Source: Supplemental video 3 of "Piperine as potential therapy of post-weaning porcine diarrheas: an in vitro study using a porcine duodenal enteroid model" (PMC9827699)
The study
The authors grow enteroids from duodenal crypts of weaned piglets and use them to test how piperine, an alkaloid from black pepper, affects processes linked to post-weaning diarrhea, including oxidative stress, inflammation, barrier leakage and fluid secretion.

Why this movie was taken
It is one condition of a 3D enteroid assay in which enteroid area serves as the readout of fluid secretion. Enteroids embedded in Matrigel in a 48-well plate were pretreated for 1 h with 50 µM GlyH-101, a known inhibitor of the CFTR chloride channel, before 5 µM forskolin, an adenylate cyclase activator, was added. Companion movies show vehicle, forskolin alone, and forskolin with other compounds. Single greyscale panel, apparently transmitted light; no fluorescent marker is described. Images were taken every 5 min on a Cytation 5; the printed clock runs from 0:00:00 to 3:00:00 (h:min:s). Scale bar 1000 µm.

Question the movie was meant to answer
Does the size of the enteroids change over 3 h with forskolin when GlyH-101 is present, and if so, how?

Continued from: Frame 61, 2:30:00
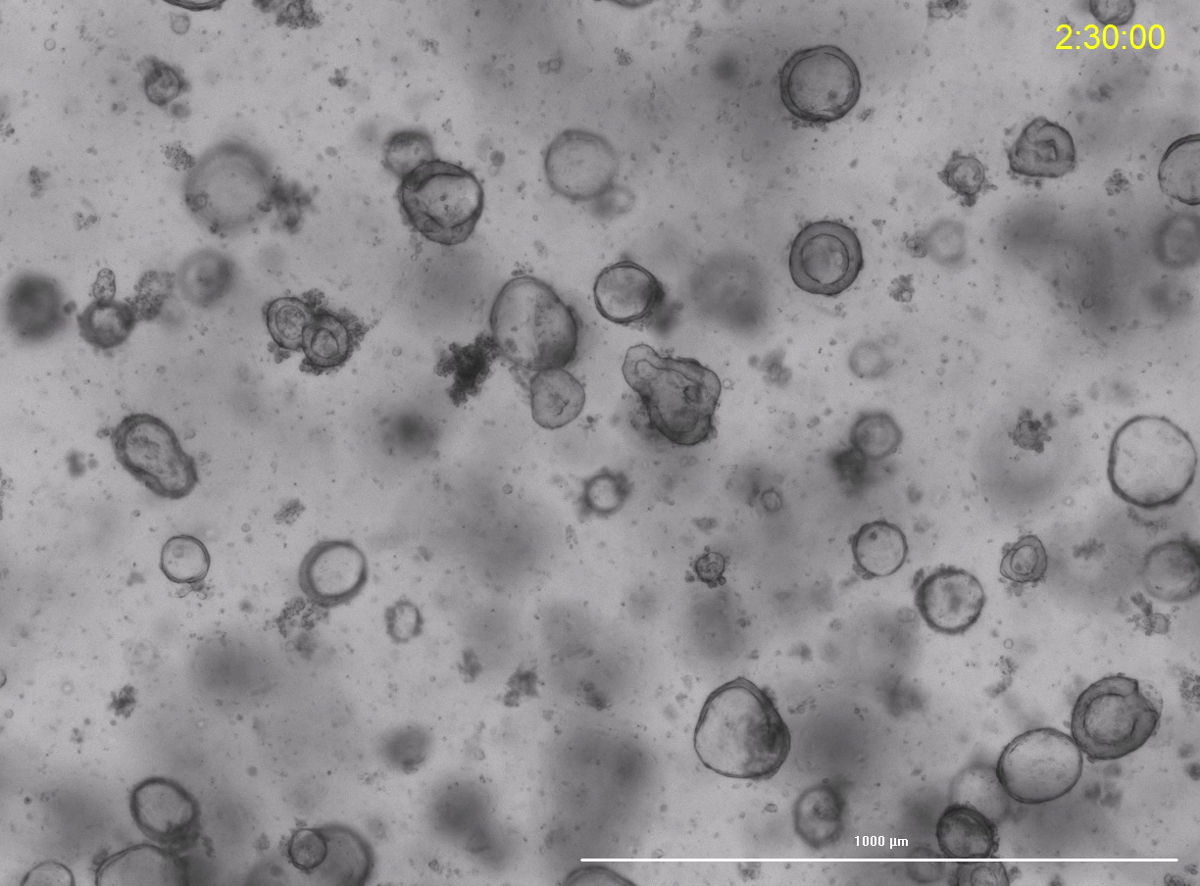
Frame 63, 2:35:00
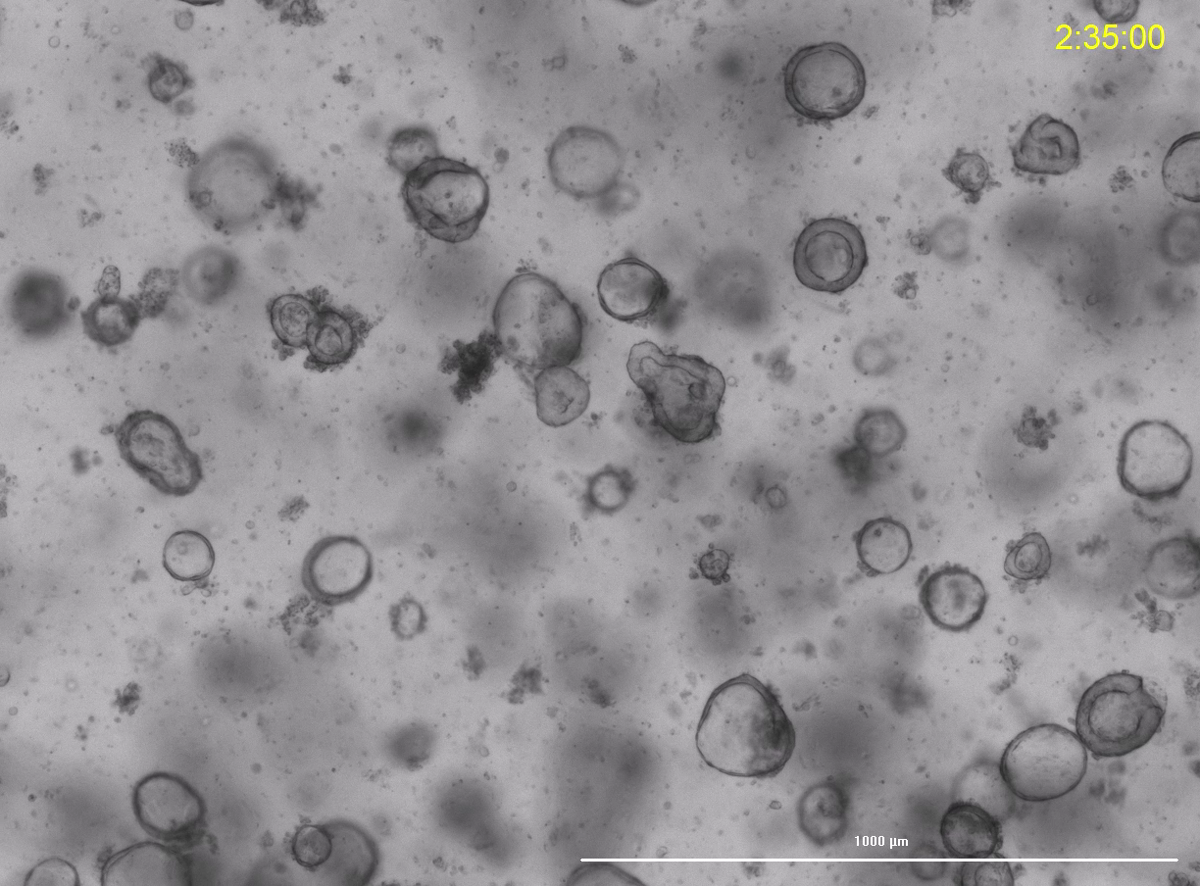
The thin-walled cyst at the right has now released much of its fluid, just after leaving its long plateau. It shrinks from about 148 to 123 µm across and from about 155 to 137 µm along its longer axis, losing roughly 35–40% of its volume, while its rim thickens and one side flattens as the stretched cells recoil. Its rim moves inward by roughly 9–13 µm in five minutes, about three to four times the fastest outward movement I measured, so a tear or junction opening fits better than absorption. The breach itself is not resolved. Its renewed growth at 2:30 may have pushed an already taut wall past its limit.

Its neighbours do not follow. The small cyst beside the large oval one holds its regained size, perhaps a few micrometres larger, the smooth lower-right cyst has all but stopped shrinking after its 2:30 drop, and the upper-left enteroid stops shrinking too. The failure is therefore local, and its lost area says little about how well GlyH-101 blocks secretion.

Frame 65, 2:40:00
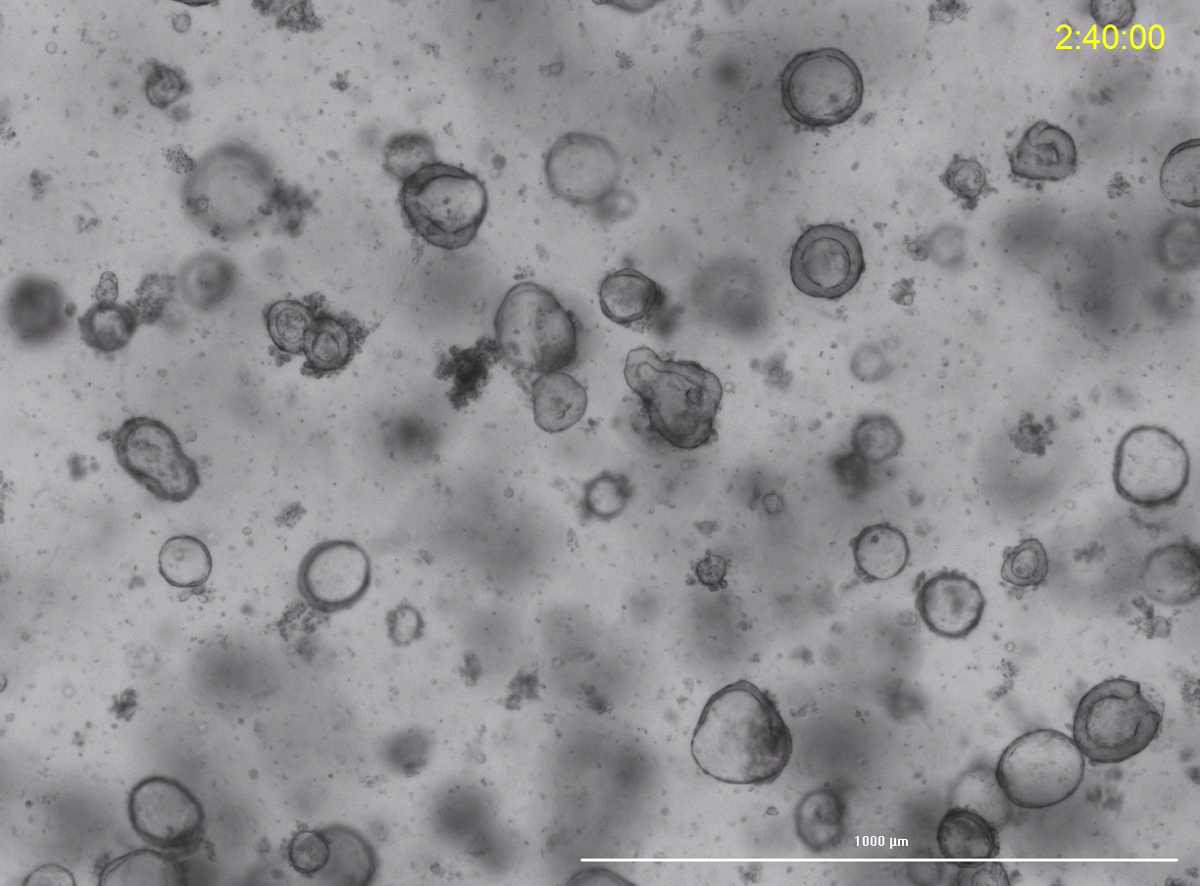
Two more filled enteroids have lost fluid, while most others hold theirs. The cyst above the lobed enteroid shrinks from about 113 to 97 µm across, losing roughly a third of its volume as its wall thickens around a smaller lumen. It had already dropped slightly by 1:25 and more clearly by 1:40 and then refilled, so this further loss supports my 2:30 idea that repaired junctions can give way again, though the breach itself is not resolved.

The oval enteroid just left of the lobed one narrows from about 148 to 135 µm and shortens too, losing about a fifth of its volume. It had filled slowly for most of the past hour and a half, so its wall had probably been loaded for a long time.

The lobed enteroid beside them, the small creased one touching the oval enteroid and the round thick-walled one keep their size, arguing against a focus shift or a field-wide drop in secretion. The thin-walled cyst at the right has stopped shrinking, so its leak has either narrowed or lost its driving pressure; refilling is not yet clear.

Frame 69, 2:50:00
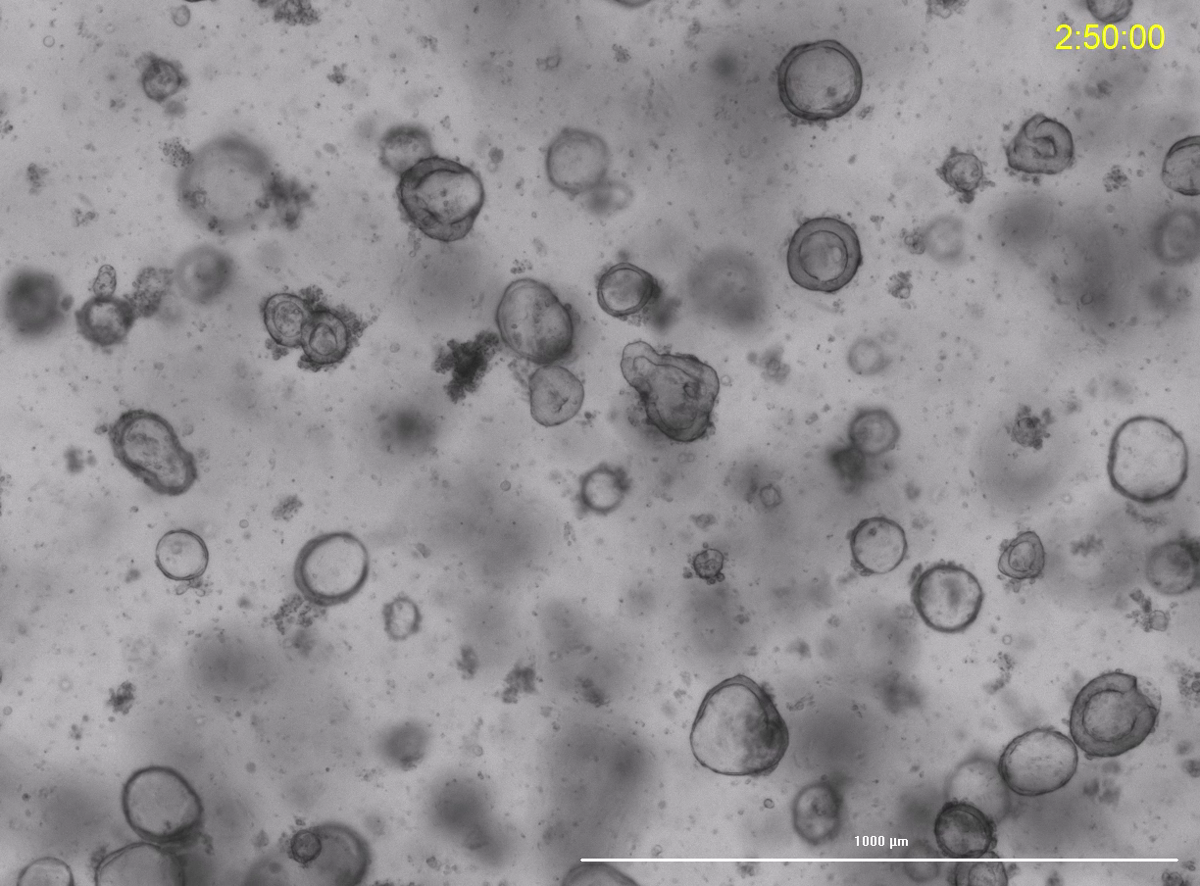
The enteroids still secrete late in the assay, and two more thin-walled cysts lose their fluid abruptly. The smooth cyst near the upper-left enteroid shrinks from about 127 to 108 µm by 2:45, losing roughly 40% of its volume, then at most regains a few micrometres. The small cyst beside the large oval one holds until 2:45, then drops from about 141 to 124 µm, losing roughly 30%. It had more than doubled its volume since 1:55, so fast refilling probably reloaded a weak wall.

Meanwhile the thin-walled cyst at the right refills from about 127 to 135 µm across and lengthens too, answering the doubt left at 2:40: its wall now holds fluid again, probably after resealing. The lower-left cyst also widens by about 8 µm. The oval enteroid left of the lobed one drains further by 2:45, then recovers slightly.

Gains and losses side by side again point to local wall failure, with secretion persisting despite GlyH-101.

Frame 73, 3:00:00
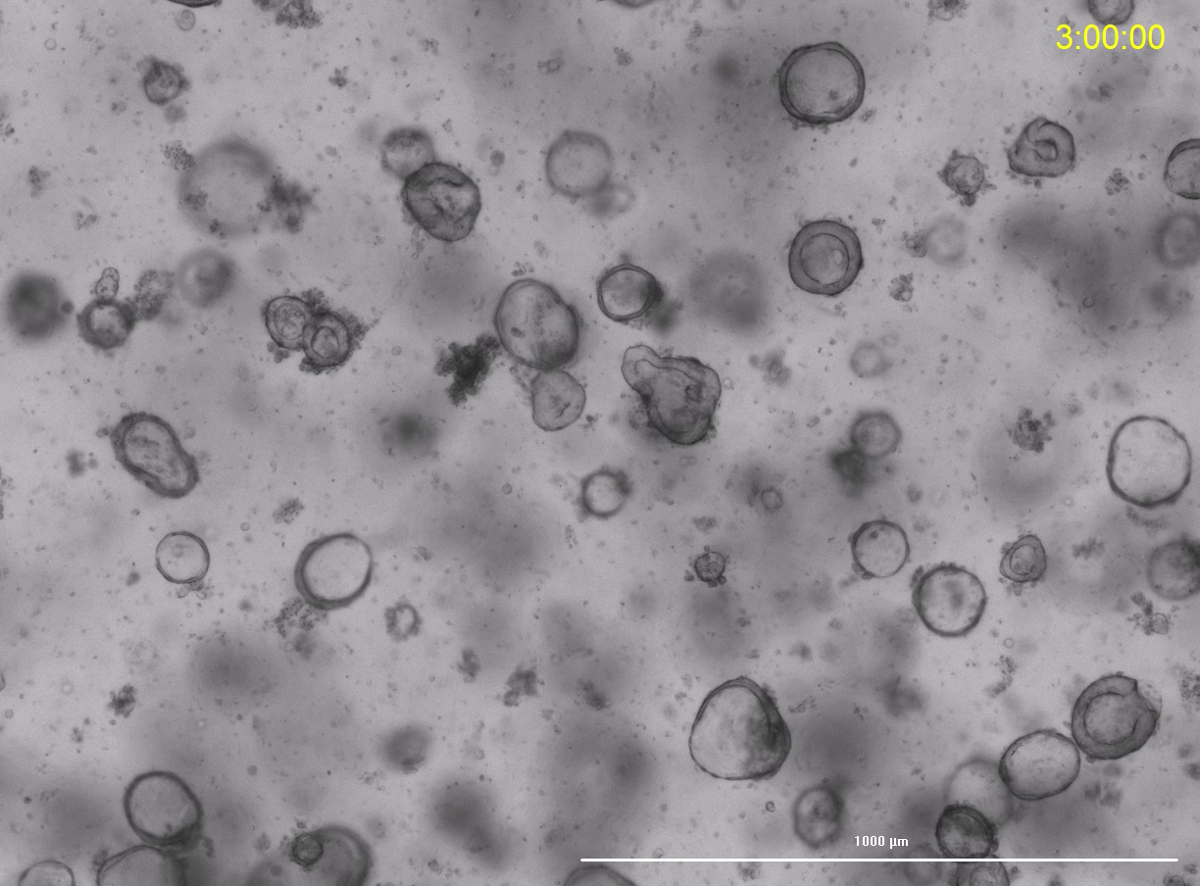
The enteroids end the assay still secreting and still losing fluid locally. The oval one left of the lobed enteroid refills steadily from about 129 to 141 µm across and lengthens too, so its wall holds again. Its rim moves out about 3 µm per five minutes, matching the early rate I measured in another cyst, so net filling can still be fast at three hours. The thin-walled cyst at the right also keeps refilling, to about 141 µm across.

The upper-left enteroid instead drops from about 143 to 131 µm by 2:55, losing roughly a quarter of its volume as its lumen folds, then stops shrinking. Probably its repaired wall gave way again. The small creased, lobed and round thick-walled enteroids stay unchanged.

Across three hours, then, many enteroids swell despite GlyH-101, but repeated release limits their final size. In the companion vehicle movie sampled enteroids barely change, so forskolin probably drives this swelling. In the forskolin-alone movie sampled enteroids fill faster at first but end with similar area, so GlyH-101 seems to slow secretion early without abolishing it. Which channel carries the remainder is not shown.

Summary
Each duodenal enteroid traps the fluid its epithelium secretes. Forskolin is known to raise cAMP, which opens apical CFTR and reduces NHE3 absorption, so chloride, sodium and water should accumulate in the lumen. GlyH-101 should oppose the chloride step. Here outlines showed no measurable swelling at 0:05–0:10, although the first lumens were opening by 0:10. Thin-walled cysts expanded from about 0:15, filling steadily through 0:35. Thicker epithelia first opened their lumens and thinned their walls, with little change in outline.

From 0:40, individual cysts shrank abruptly while neighbours kept filling, which points to local wall or junction failure. Several refilled: the small cyst beside the large oval enteroid lost fluid at 0:55 and again by 1:55, nearly tripled its volume by 2:40, then lost about 30% by 2:50. The smooth lower-right cyst failed near 2:00 and again at 2:30. The thin-walled cyst at the right peaked near 2:30, dropped at 2:35 and was refilling at 3:00. The lobed and round thick-walled enteroids changed little after 0:35. Net secretion therefore persisted to the end.

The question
Yes, size changes: many enteroids swell despite GlyH-101, fastest between 0:15 and 0:35, then diverge through filling, release and refilling. Median outline area of 15 enteroids traced here is about 1.1 times baseline at 0:20, 1.5 times at 0:35 and 2.1 times at 3:00, although some baseline outlines are blurred and these are chosen, in-focus individuals.

The companion movies help interpret this. With vehicle, ten traced enteroids stay within about 1% of baseline in the median through the first hour and gain about 6% by 3:00, so the swelling depends on forskolin. With forskolin alone, 14 enteroids fill sooner, about 1.5 times at 0:20 and 1.9 times at 0:35, yet end near the same 2.1 times. GlyH-101 therefore seems to slow early filling rather than prevent it, and final area hides the difference. With CFTRinh-172, filling is as fast as with forskolin alone, so the delay cannot be assigned to CFTR with confidence. This is one field per condition, not replicated. Incomplete CFTR block, other anion channels, off-target drug effects (both inhibitors also affect non-CFTR channels; PMC9849171) and reduced absorption all remain possible. Gallbladder organoids lacking functional CFTR still swell with forskolin (PMC9171199).

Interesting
Enteroids repeatedly release fluid and refill. Pressure probably opens junctions or tears the wall, which then reseals, so final area mixes secretion with repair. Sharp drops also occur with forskolin alone, about twice as often per enteroid, and none occurred in vehicle, as expected if faster filling overloads walls. I am confident of the cycles and moderately confident of local failure; no breach was directly resolved, but the large oval enteroid notches inward beneath a pocket of debris as it shrinks after 0:55. Fluorescent dextran in the lumen, with a ZO-1 reporter, would show leaks and their closure.

Thick-walled enteroids enlarge their lumens with little outward growth, as the round one does by 0:35. Cells probably flatten as the lumen fills, so outer area under-reports secretion. I am fairly confident of the pattern, less of the cause; 3D membrane imaging could measure lumen volume and cell height.

Responses differ within one well: the lobed enteroid hardly swells, and the upper-left one stretches mainly on one side. Cell composition, CFTR level, stiffness or leak could explain this, and I am unsure which. Following individual enteroids, then staining for CFTR and cell-type markers, alongside stiffness and dextran-leak measurements, would help separate them.

